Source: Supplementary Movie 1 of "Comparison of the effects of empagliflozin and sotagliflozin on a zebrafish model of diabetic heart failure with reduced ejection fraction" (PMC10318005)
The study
The authors make a zebrafish larval model of diabetes combined with heart failure (glucose from 3 days post-fertilization, streptozotocin at day 4, terfenadine at day 5) and test two diabetes drugs in it: empagliflozin (EMPA, SGLT2 inhibitor) and sotagliflozin (SOTA, SGLT1/2 inhibitor).

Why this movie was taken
To compare the beating heart across treatments. Hearts of anaesthetised Tg(myl7:EGFP) larvae, with EGFP (green) in the heart muscle, were filmed by inverted fluorescence microscopy, after more than 24 h of drug. Nine labelled hearts are shown together. Top row: VEH (vehicle), then EMPA 0.04, 0.2, 1 and 5 µM. Bottom row: clock at left, then SOTA 0.04, 0.2, 1 and 5 µM. The clock runs from 00:00:00 to 00:03:06, probably minutes:seconds:video frames, so about 3 s; its format is not stated. No scale bar.

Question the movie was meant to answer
How does each heart move and change in size during beating, and does this, or heart shape, differ between treatments and concentrations?

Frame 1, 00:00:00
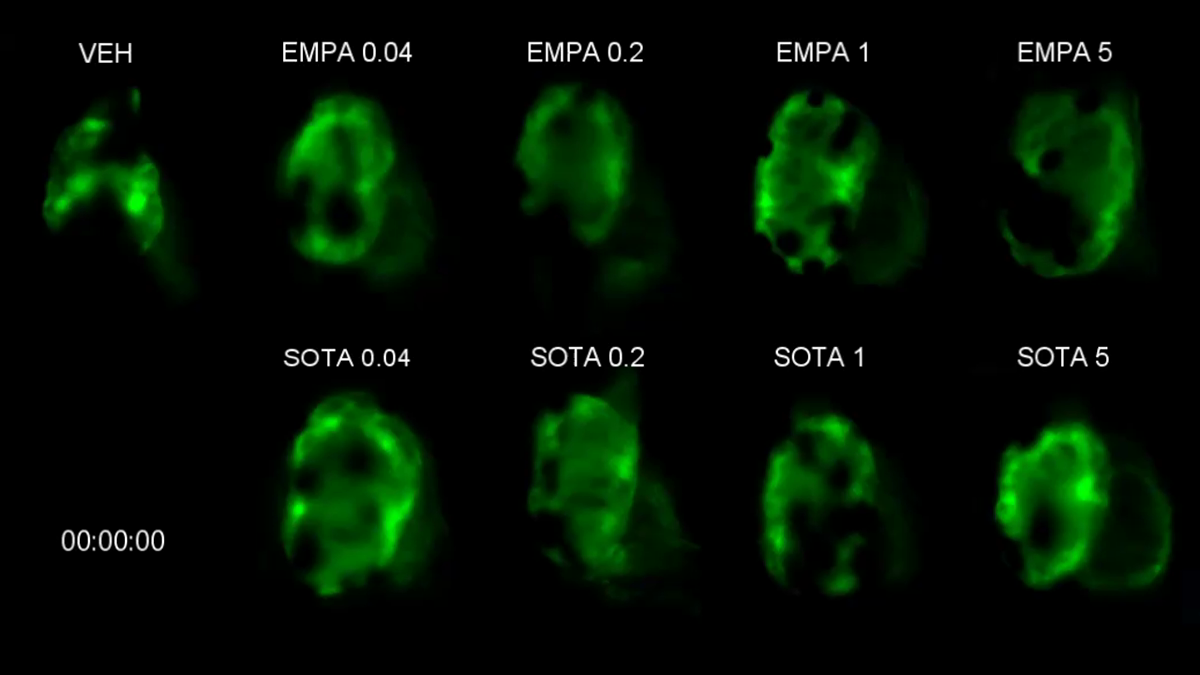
Each larva's heart is a two-chambered pump: the thin-walled atrium collects venous blood and squeezes it into the thicker-walled ventricle, which ejects it toward the gills. The myl7 promoter drives EGFP in the cardiomyocytes of both chambers, so the signal outlines muscle, not blood. In each normal beat, excitation spreads from the venous pole through the atrium, pauses at the atrioventricular canal, then triggers calcium release and shortening of ventricular myocytes. Here that pump has been stressed by glucose, the beta-cell toxin streptozotocin and terfenadine, a hERG channel blocker. In other larvae, terfenadine alone slowed the heart and blocked every second ventricular beat (PMC8533351). The movie asks whether SGLT2 or combined SGLT1/2 inhibition preserves filling and contraction.

In most drug-treated larvae, a bright, compact oval, probably the ventricle, lies beside a dimmer rounded chamber, probably the atrium, clearest at SOTA 5 and EMPA 1. The vehicle heart shows only pieces of muscle: a bent arch, a separate bright patch across a dark gap, and a faint tail that may be atrium. Together the pieces span about the length of the other ventricles, so large overlying melanophores probably mask an oval chamber, and neither a small nor a misshapen heart can be concluded. Sharp dark spots in the other hearts are probably melanophores too, rather than gaps in the myocardium. The hearts need not be in the same phase, so one frame cannot reveal contractility.

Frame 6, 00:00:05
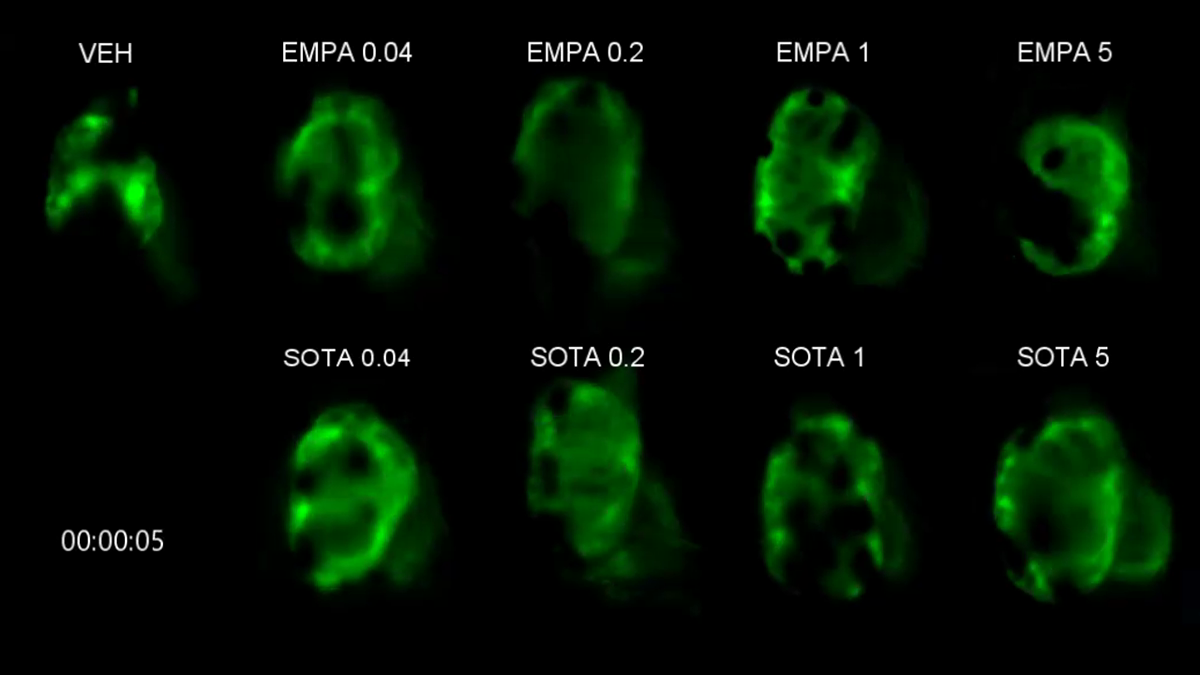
The hearts are caught in different phases of the pump cycle. At SOTA 5 the ventricle relaxes and fills: its compact oval widens and dims while the neighbouring atrium shrinks and brightens. This reciprocal change supports the earlier chamber identification and suggests that atrial contraction is pushing blood through the atrioventricular canal as ventricular myocytes clear calcium and lengthen. EMPA 0.2 also expands and dims, EMPA 0.04 widens by about a seventh, the upper end of SOTA 0.2 re-extends, and SOTA 1 widens slightly, all consistent with filling.

EMPA 5 does the opposite. Its ventricle draws inward, becoming shorter and brighter, as expected in systole, when shortening myocytes thicken the wall. SOTA 0.04 contracts more modestly. EGFP is not a calcium sensor, so the brightness changes probably reflect muscle packed into a smaller area, with some effect of focus.

The visible vehicle muscle draws in only slightly, which over a fraction of a second could be one slow part of its beat. EMPA 1 is still showing the same repeated image, so its stillness says nothing about its contraction.

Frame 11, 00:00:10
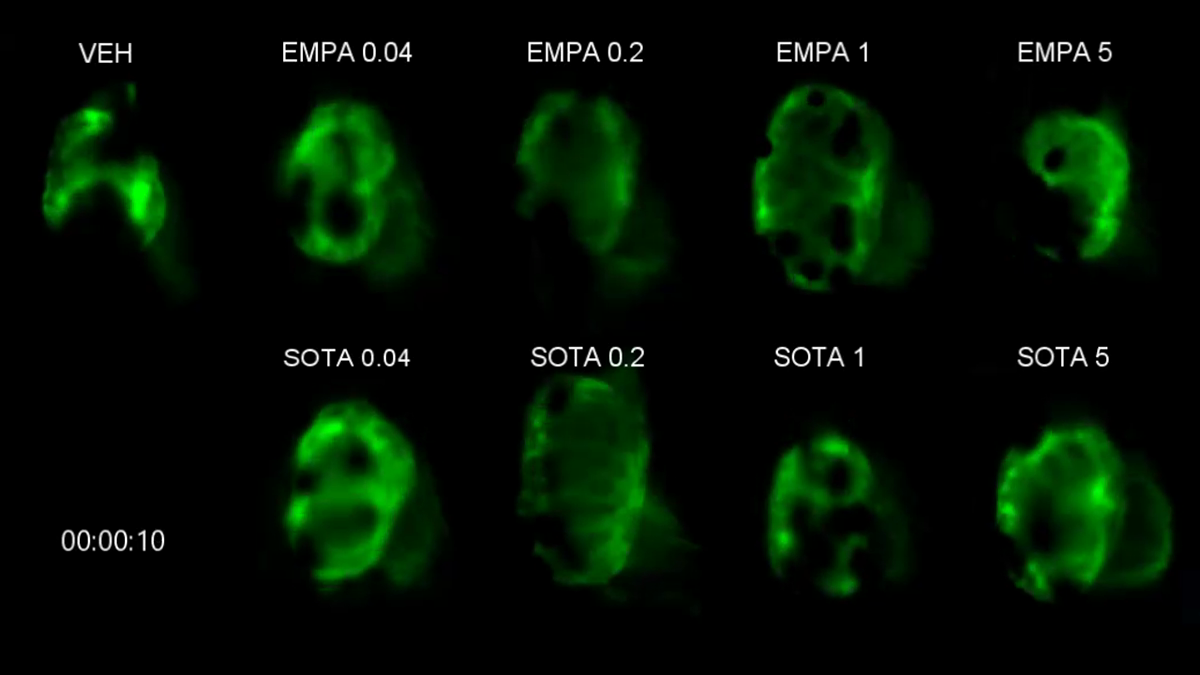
Several hearts pass into the opposite phase of their cycle. EMPA 1 now fills: its ventricle widens, extends at its lower end and dims as the adjacent atrium becomes brighter, so atrial systole is probably driving blood into relaxing ventricular muscle. The SOTA 0.2 ventricle also expands and dims, with faint bands that may be muscle ridges in its stretched wall.

SOTA 1 has gone from filling to ejection, its ventricle shortening and narrowing markedly as its myocytes contract. The SOTA 5 ventricle also begins to contract while its atrium enlarges and dims, as expected when the atrium refills during ventricular systole. EMPA 5 contracts further, its lower rim retracting or slipping behind pigment. EMPA 0.04 reverses its recent filling, narrowing by about a tenth and brightening; EMPA 0.2 also shortens and SOTA 0.04 draws in further.

The visible vehicle muscle spreads a little and lengthens by about 5%, probably the start of filling; a full beat is needed to judge it. Each heart's image is renewed only every four or five clock frames, so contraction speed cannot be read.

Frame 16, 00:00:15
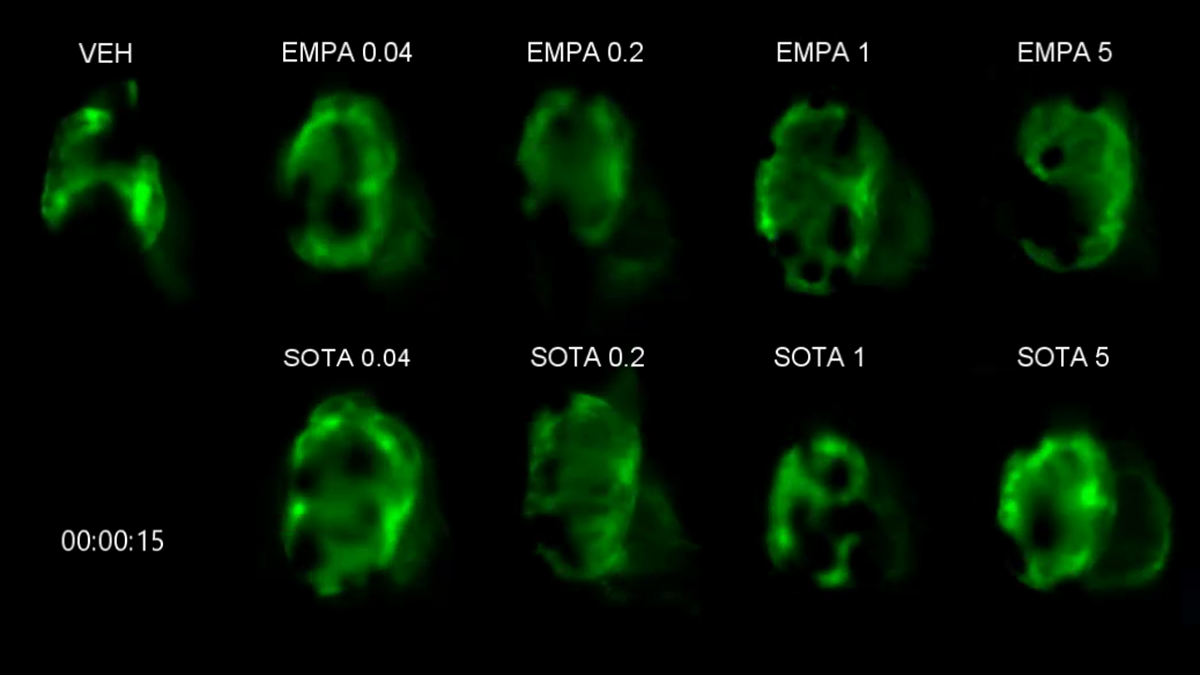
Filling and ejection swap again in several larvae. The SOTA 0.2 ventricle, just stretched, enters systole: its upper end pulls down and its wall brightens as shortening myocytes pack together. EMPA 1 also contracts, its upper end retracting while its lower end stays extended and its atrium dims as it starts to refill. SOTA 5 narrows further beside a distended atrium, extending its ejection, and EMPA 0.2 shortens by about a seventh.

EMPA 5 relaxes, its ventricle lengthening and its lower rim reappearing, so that rim had been drawn behind pigment rather than lost. SOTA 0.04 then fills too, its wall spreading outward and its lower end extending, with EMPA 0.04 expanding less. In EMPA 1 and SOTA 0.2, dark spots inside the stretched outline become notches as muscle retracts past them, strengthening the case for stationary overlying melanophores.

SOTA 1 stays contracted. The visible vehicle muscle lengthens again slightly, continuing the spread begun in the last interval, so it is probably filling slowly while other hearts reverse phase. Its contraction cannot be judged until it reverses too.

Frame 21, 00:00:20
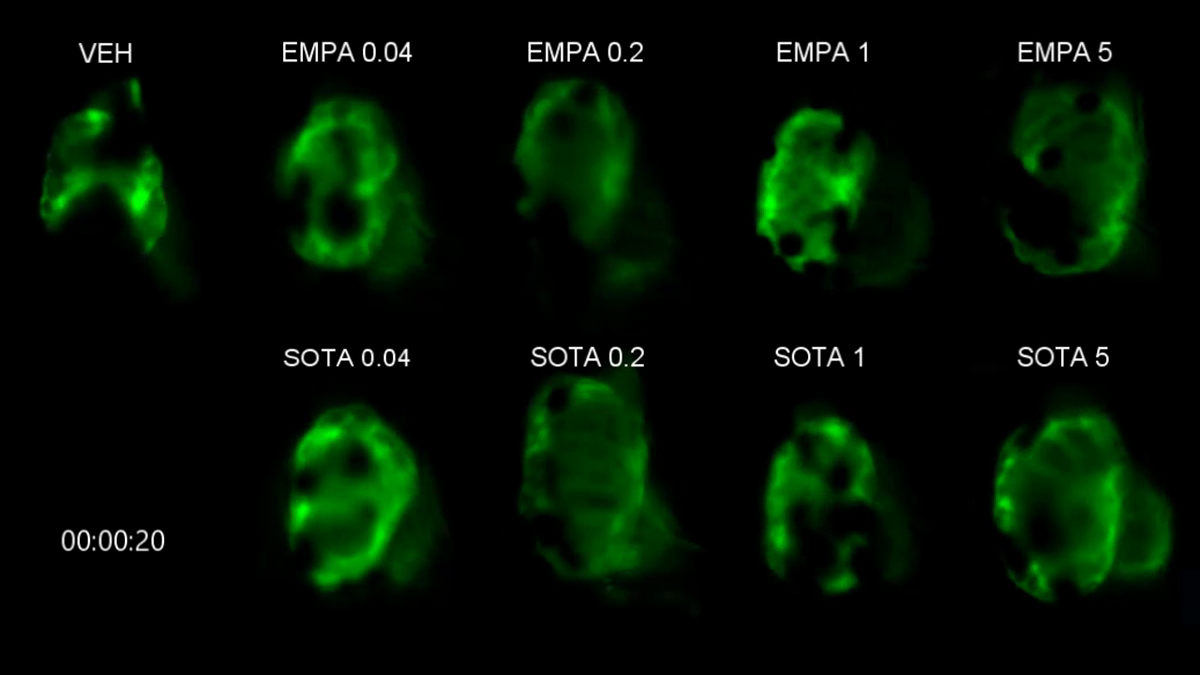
Several ventricles refill, and SOTA 5 and SOTA 0.2 each return to a filled state, so both have now cycled through filling, ejection and filling. In SOTA 5, the ventricle widens and dims as its atrium shrinks and brightens, repeating the reciprocal exchange expected when atrial contraction loads relaxing ventricular muscle. The SOTA 0.2 ventricle re-expands too, and its crosswise bands reappear, which supports their being muscle ridges, probably trabeculae, spread apart by stretch. EMPA 5 continues to fill, EMPA 0.2 expands and dims, and SOTA 1 lengthens as it leaves systole.

EMPA 1 instead extends its ejection: its lower end retracts and its wall brightens beside an enlarged atrium. SOTA 0.04 also contracts, its upper end and flank drawing inward, while EMPA 0.04 barely changes.

The visible vehicle muscle is now fully spread, about 14% longer than at 00:05, its outer edges moving away from almost fixed inner gap edges. The ventricle has therefore been filling slowly for about half a second rather than standing still, and the fixed inner edges support a pigment mask over the chamber.

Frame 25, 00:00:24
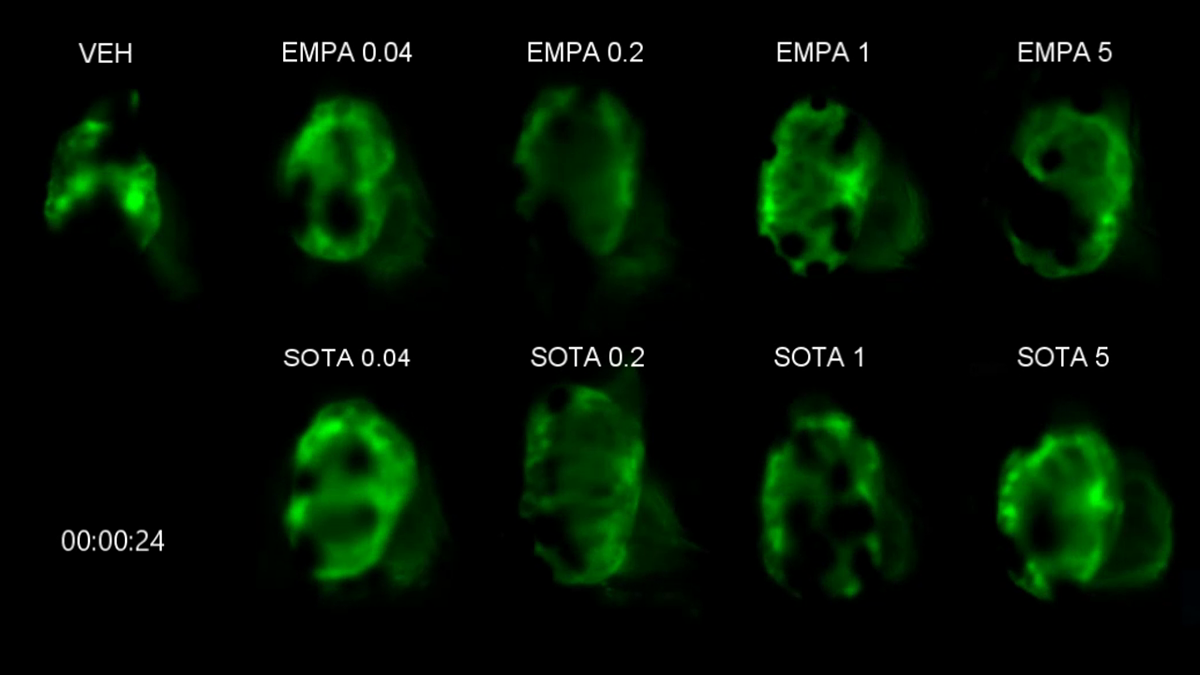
SOTA 5 enters a second systole, showing that its cycle repeats: the ventricular wall pulls inward and brightens as its myocytes shorten, while the atrium expands to a large, thin-rimmed chamber and refills. EMPA 5 also ejects, its upper end retracting and flank brightening after its long filling phase. The SOTA 0.2 ventricle shortens slightly from its stretched state, probably the start of contraction.

In EMPA 1 the atrium contracts, its lower edge retracting and its wall brightening, while the ventricle is still largely contracted. The ventricle re-extends at its upper end only; its lower end stays notched, so this atrial beat adds little to its filling. SOTA 1 widens and dims, and EMPA 0.2 extends its lower tip. EMPA 0.04 draws in modestly, and SOTA 0.04 stays contracted.

The vehicle reverses from filling to systole: its visible muscle draws together and shortens by about an eighth along its length. Its myocytes clearly contract, by a fraction comparable with some treated ventricles, though pigment hides too much of the chamber to estimate ejection.

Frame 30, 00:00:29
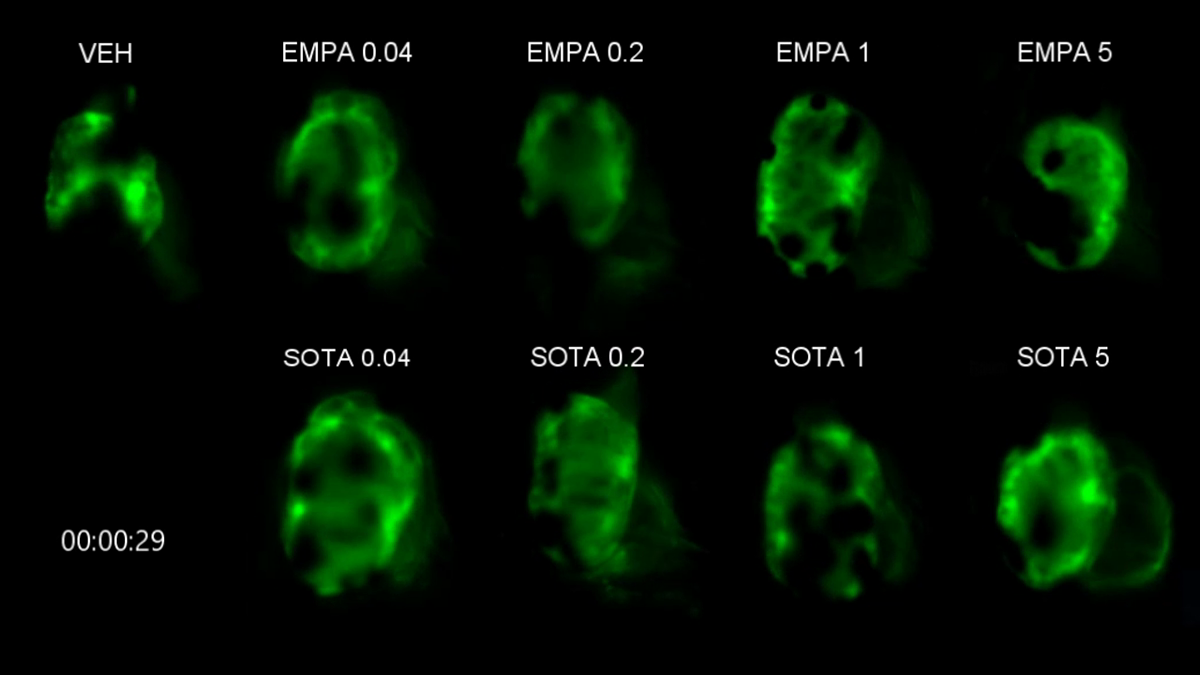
Ventricular systole repeats in several larvae, so their pumps are cycling regularly. The SOTA 0.2 ventricle enters its second ejection abruptly: its upper end pulls down past the pigment spot, leaving a notch again, and its crosswise bands brighten as shortening myocytes bring the muscle together. EMPA 5 becomes shorter, brighter and more compact, and EMPA 0.2 draws in at both ends. SOTA 5 extends its ejection, its lower tip retracting beside a still-distended atrium, and SOTA 1 begins to shorten.

SOTA 0.04 and EMPA 0.04 fill instead, their walls spreading outward. A thin outer rim now separates from brighter inner muscle, possibly compact wall over trabeculae, though blending of two moments could look the same.

In EMPA 1, the atrium relaxes, widening and dimming, yet the ventricle does not shorten after that atrial beat and stays notched and partly contracted. The beat may not have been conducted. In terfenadine-treated larvae with 2:1 atrioventricular block, the ventricle remains contracted through the missed beat, probably because its plateau and refractory period are prolonged (PMC8533351).

The visible vehicle muscle thickens and spreads slightly, consistent with the first part of relaxation.

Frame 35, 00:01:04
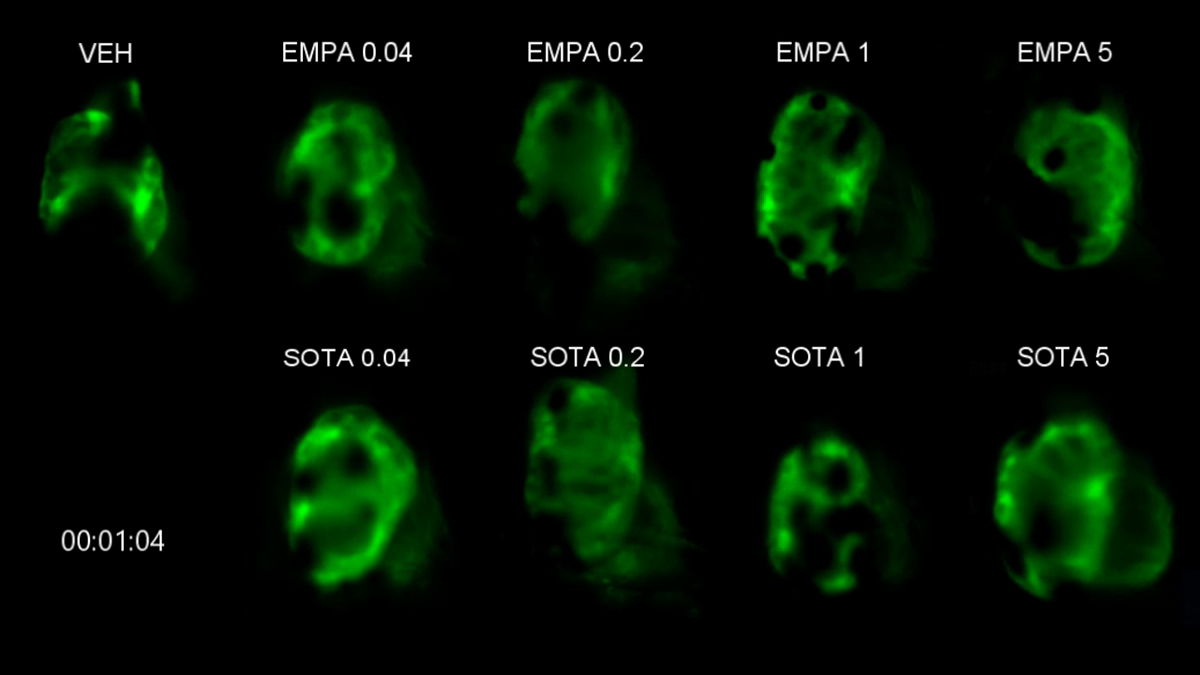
The clock rolls over after frame 29, confirming about 30 frames per second, so these events span roughly a sixth of a second. SOTA 1's second systole deepens: shortening myocytes pull its wall inward at both ends while the adjacent atrium becomes fainter. Its ejections began about 20 frames apart, against about 13 to 16 in SOTA 0.2 and SOTA 5, suggesting a slower rhythm, though coarse sampling limits this. EMPA 0.04 and SOTA 0.04 also contract.

SOTA 0.2, EMPA 5 and SOTA 5 refill. The SOTA 5 ventricle expands and its ridges spread apart while the atrium remains large, so early filling probably comes from muscle relaxation before atrial contraction adds its share.

EMPA 1's ventricle still shows no new shortening after the atrial beat at 00:24. Its lower end remains notched and its atrium large, so it is slowly finishing its last contraction, which favours an atrial beat that failed to reach excitable ventricular muscle over merely slow conduction.

The visible vehicle muscle stretches to its longest so far, its limbs spreading and thinning, so the ventricle has refilled within about half a second of its last contraction.

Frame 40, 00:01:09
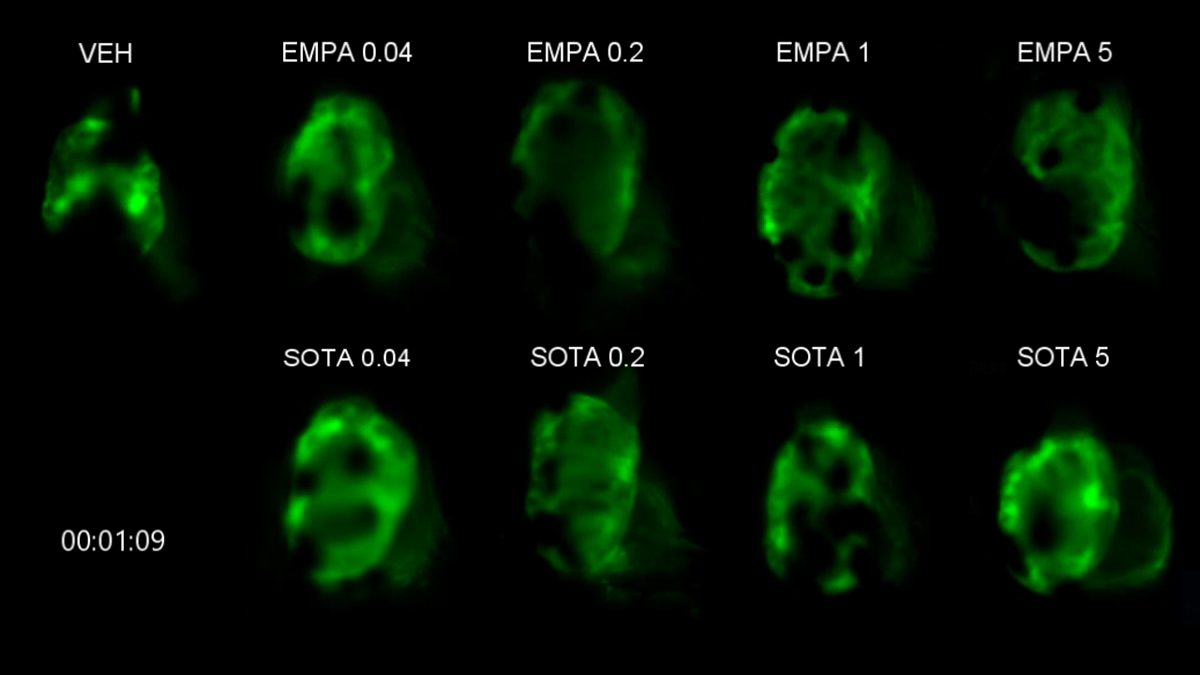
The SOTA 5 and SOTA 0.2 ventricles enter a third systole, sustaining a cycle of roughly 11 to 16 clock frames. SOTA 5 tightens into a bright, compact oval beside its thin-rimmed, relaxing atrium. SOTA 0.2 first stretches fully, then its upper end pulls down as its myocytes shorten.

EMPA 1's atrium contracts again, 11 frames after its beat at 00:24, and this time it completes ventricular filling: the atrium brightens while the ventricle's lower end extends around its pigment spots. The ventricle then contracts, its upper end retracting before its lower end moves, so shortening starts unevenly. This systole comes 27 frames after the one at 00:12, with two atrial beats between them. That is what 2:1 atrioventricular conduction would look like.

EMPA 0.2 and SOTA 1 refill, SOTA 0.04 expands slightly, EMPA 0.04 lengthens but narrows, and EMPA 5 changes little.

The visible vehicle muscle draws together again, about 17 frames after its last contraction. Its rhythm therefore seems somewhat slower than SOTA 5's but faster than EMPA 1's, and its shortening is not obviously weaker than that of the least mobile treated hearts.

